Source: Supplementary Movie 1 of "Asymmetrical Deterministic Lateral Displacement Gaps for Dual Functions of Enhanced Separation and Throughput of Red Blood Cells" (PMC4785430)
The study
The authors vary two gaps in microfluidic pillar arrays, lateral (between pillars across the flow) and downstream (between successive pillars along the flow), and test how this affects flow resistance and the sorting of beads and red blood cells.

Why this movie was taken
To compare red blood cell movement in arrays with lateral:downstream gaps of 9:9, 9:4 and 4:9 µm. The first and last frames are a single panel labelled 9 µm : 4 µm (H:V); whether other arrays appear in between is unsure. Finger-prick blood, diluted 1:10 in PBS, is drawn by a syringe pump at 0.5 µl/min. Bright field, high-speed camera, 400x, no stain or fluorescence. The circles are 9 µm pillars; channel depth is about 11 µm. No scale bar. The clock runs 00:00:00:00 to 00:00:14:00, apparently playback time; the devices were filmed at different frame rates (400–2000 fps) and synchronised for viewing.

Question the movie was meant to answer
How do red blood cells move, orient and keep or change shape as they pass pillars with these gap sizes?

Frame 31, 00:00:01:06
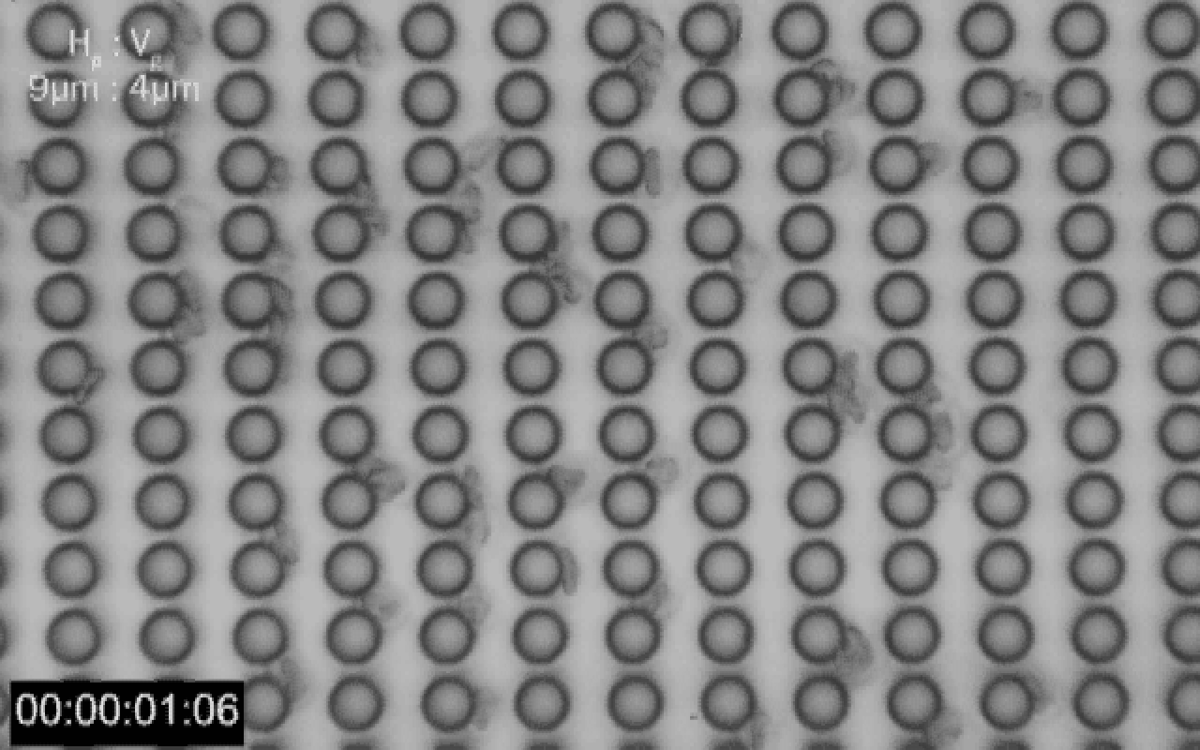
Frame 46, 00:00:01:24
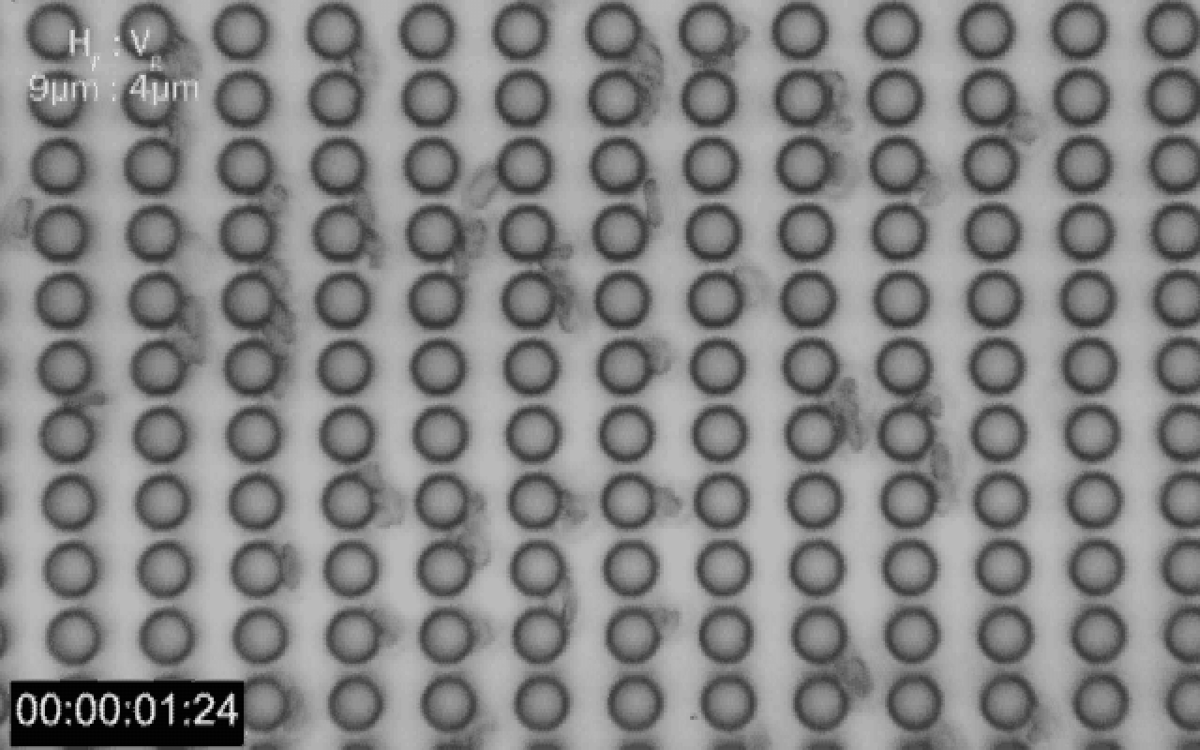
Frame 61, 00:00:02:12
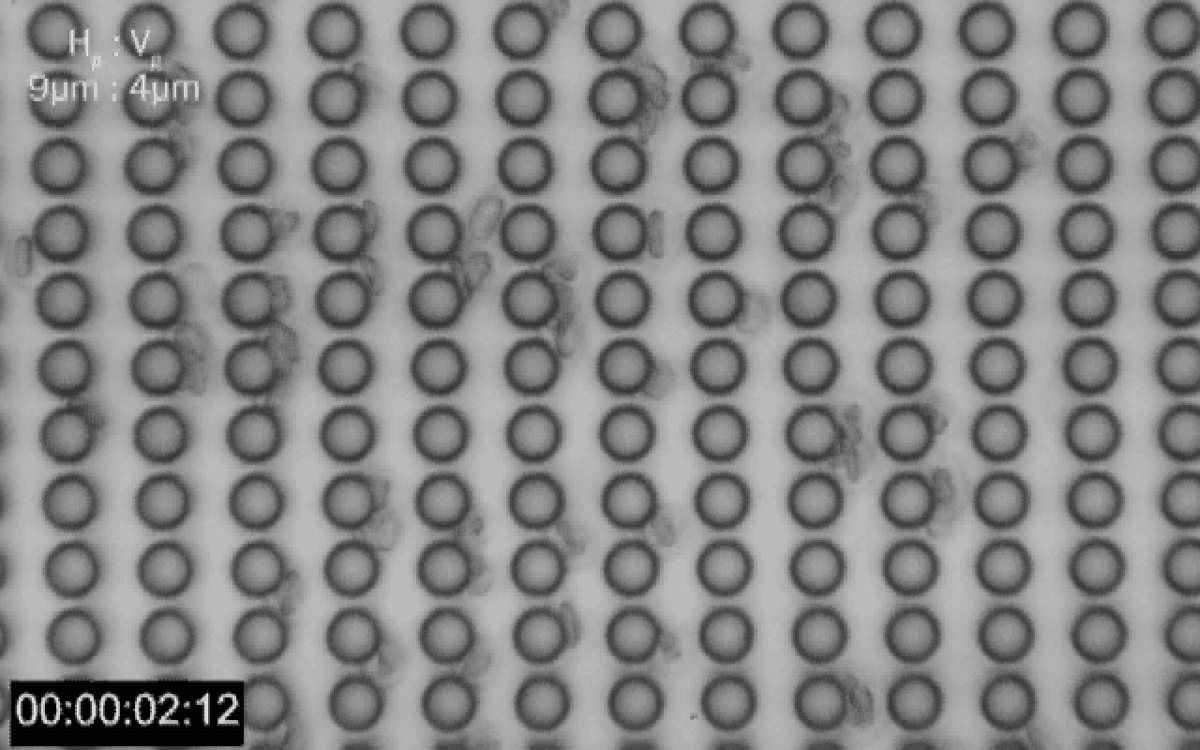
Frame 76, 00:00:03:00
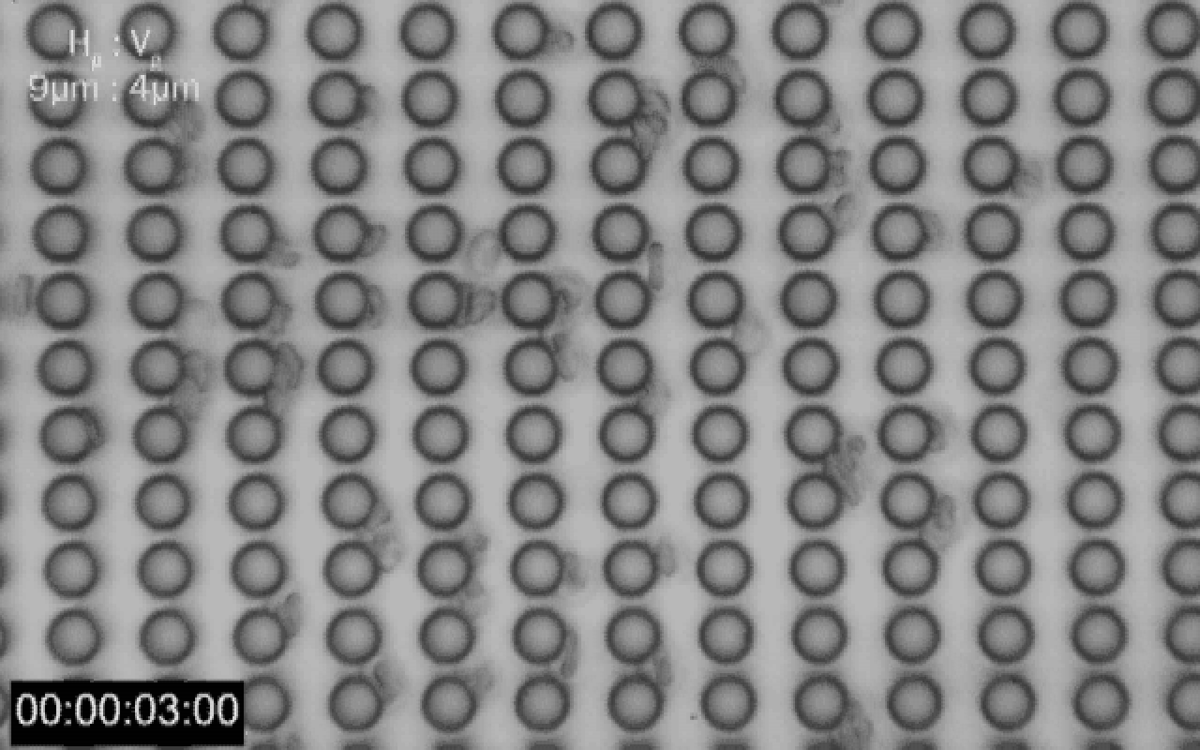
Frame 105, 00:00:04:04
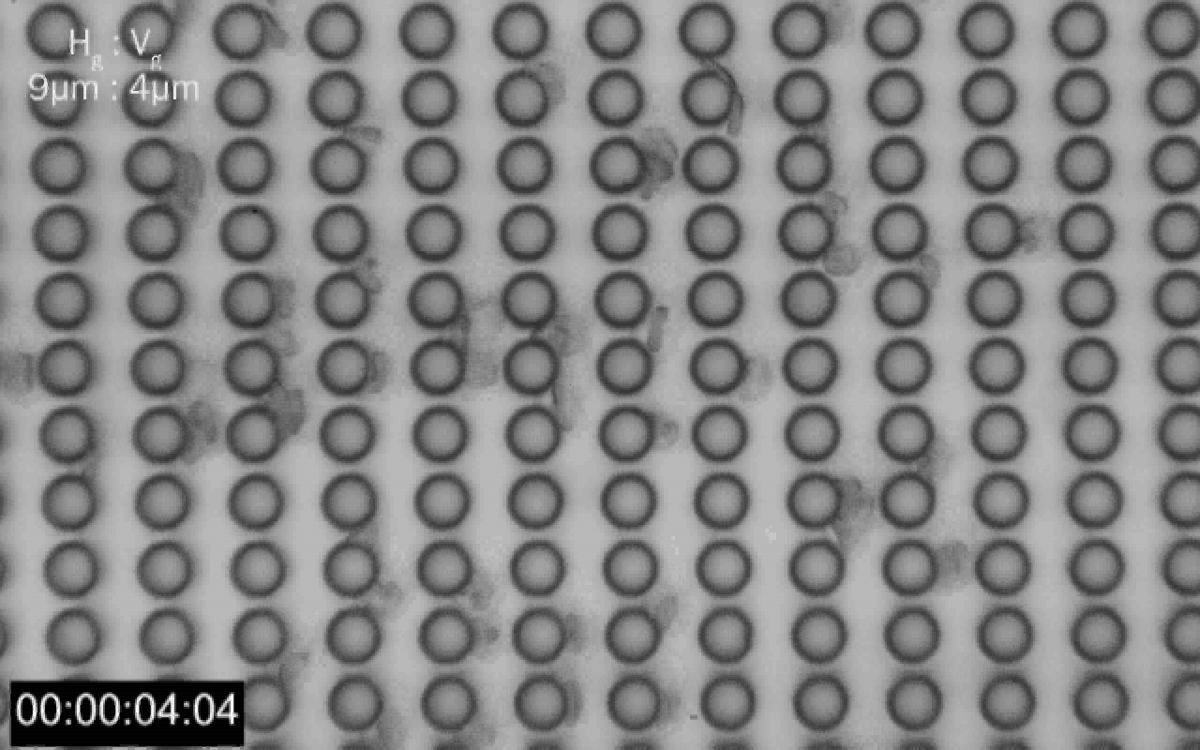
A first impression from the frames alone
Red cells close to posts flip at every second gap, so one half turn spans two pillar rows. Seen: the left-edge cell swings crosswise at a gap near 01:24, slides lengthwise past the next gap rocking back without flipping, flips again near 07:00, and again near 12:06. The two intervals are about equal (roughly 130 frames each). Two slender cells left of centre also flip at one gap and slide past another. Known: discs tumble in shear, and effective size in displacement arrays depends on orientation. Inference: the pillar lattice may entrain tumbling into a two-row rhythm, so a cell presents a different width at successive gaps. Only three cells show it, and others flip at nearly every row or skip several.

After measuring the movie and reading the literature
Red cells somersault only between successive posts
In this one movie, red blood cells sliding along columns of tiny posts turned end over end almost only at the narrow gaps between successive posts (53 of 54 turns), so turns came one, two or three rows apart rather than always two.

What is not shown comes first. A general two-row rhythm came out against: only 12 of 28 intervals are two rows, with 12 of one row and 3 of three. The tests for entrainment (other gaps, flow rates, stiffened cells) cannot be run on this single-array movie.

A red cell sliding beside a column of posts is in shear, slow at the post and fast in the lane, and should tumble. The first reader saw one cell tumbling on a two-row beat. That cell is real: crosswise near frames 48, 175 and 310, at rows 5.53, 7.54 and 9.51, rocking back at the gaps between. A second, 30% faster cell does the same at rows 1.52, 3.53 and 5.50. These are the only 2 of 16 multi-flip tracks that keep two rows at every threshold. Slender cells mostly differ: one flips three rows apart, another skips about three rows, a rod passes over four without flipping.

What most tracks share is where they flip. Of 54 flips in 26 tracks, 53 lie at the gap between successive posts, 7 of 7 in the most elongated cells. Synthetic ellipses tumbling uniformly over the same posts showed no such locking (R at most 0.20 against 0.95). That control did not cover round cells, and 7 of 15 re-measured sequences change with threshold, so single flips of round cells are uncertain.

At a gap the cell either rocks back or passes through crosswise, and its tilt just before goes with the outcome (AUC about 0.9); tilt beside the post predicts less (0.71). The likely cause, inferred, is shear plus a steric block: elongated cells run about 2.5 µm off the post, too close to lie crosswise there. Faster cells flip less (Spearman -0.61, 19 tracks), but measured distance from the post showed no relation (p = 0.62).

Shuffling within tracks gives more two-row intervals than chance in most settings, but p ranges from 0.007 to 0.22 across thresholds and subsets, uncorrected. It remains a hint.

The source paper says cells align face-side to the pillars, citing this movie, and plots no orientation in what I read; Figs 1-3 stayed unopened. Nearest work links red-cell tumbling to lane swapping and lattice mismatch (PMC5052630), and notes rotation between posts (PMC8303182). New is the measured flip phase and whole-row spacing. Two simulation papers were out of reach. Verdict: observation confirmed, interpretation partly supported, a new case of known tumbling physics.

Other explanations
(1) Free uniform tumbling averaging two rows. Against: R about 0.95 versus at most 0.20 in synthetic uniform tumblers, and visible rocking back. For: flip rate falls with speed. Under 5%. (2) Segmentation artefact from dark post rims. Against: synthetic angle error 1.6-1.7 degrees; crosswise cells visible in raw crops at gaps; 7 of 7 flips at gaps in the most elongated tracks. For: 7 of 15 sequences change with threshold; the control used one distance, an elongated ellipse and no rocking or round cells, so round-cell flips are not validated. About 5% for gap locking as a whole, considerable for individual round-cell flips. (3) True 1:2 locking by the lattice, the first reader's idea. For: shuffle excess in most threshold settings; equal intervals in two cells of different speed. Against: 16 of 28 intervals are not two rows; only 2 threshold-stable two-row cells; p reaches 0.14 to 0.22 in some settings without the discovery cell; no varied flow or gap. About 15%. (4) Angle reset after a flip makes the next gap a rock. For: with the first classifier, elongated cells flipped again at the next gap in 1 of 10 cases after a flip versus 12 of 24 after a rock. Against: round cells 6 of 17 versus 8 of 22; pre-gap angle -20 versus -25 degrees, p = 0.14. Unproven. (5) Cell-cell collisions: not tested; unlikely for the isolated left-edge cell.

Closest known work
Nearest opened: PMC5052630 (passages). Red cells in circular-post arrays tumble at physiological viscosity contrast; tumbling directly precedes and follows lane swapping; a mismatch between cell motion and periodic geometry sets how many pillars are passed before the next swap. Same: cell rotation interacts with the lattice. Left as new: the row phase of each half turn and whole-row spacing in cells travelling along a post column, which I did not find in the passages read. PMC8303182 (passages): 'cells rotate between each stress event' and tumble and bend up to 90 degrees on collision in tilted post arrays; measures shape change, not flip phase or skipped rows. It makes rotation between posts already known. PMC4213443 (passages): shear alignment sets apparent size. PMC12113680, PMC10892238 (passages): flipping or tumbling with inverse-L and I-shaped pillars. PMC7770818 review (passages): I- or L-shaped pillars induce rotation. PMC6630740 (passages): 2-D simulation, no tumbling found. Not reached: Kabacaoglu and Biros 2019 and Zhang et al. 2019 (cited), the likeliest places for this in simulation.

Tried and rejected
A universal two-row rhythm: rejected (12 of 28 intervals). First flip classifier (net angle between posts) missed slow uniform tumblers (synthetic P = 2.3 gave none) and was replaced by a permanent-crossing detector that recovers 2.29 and 3.09. First segmentation at threshold 8 merged cells; redone at 15, re-measured at 11-23. Distance from post as a cause: not shown (AUC 0.55, tracks p = 0.62). Angle memory after a flip: p = 0.14. One flip of 54 lay off the gap (track 26, row 4.19), 0.5 row after another: probably a tracking error at the end of that track.

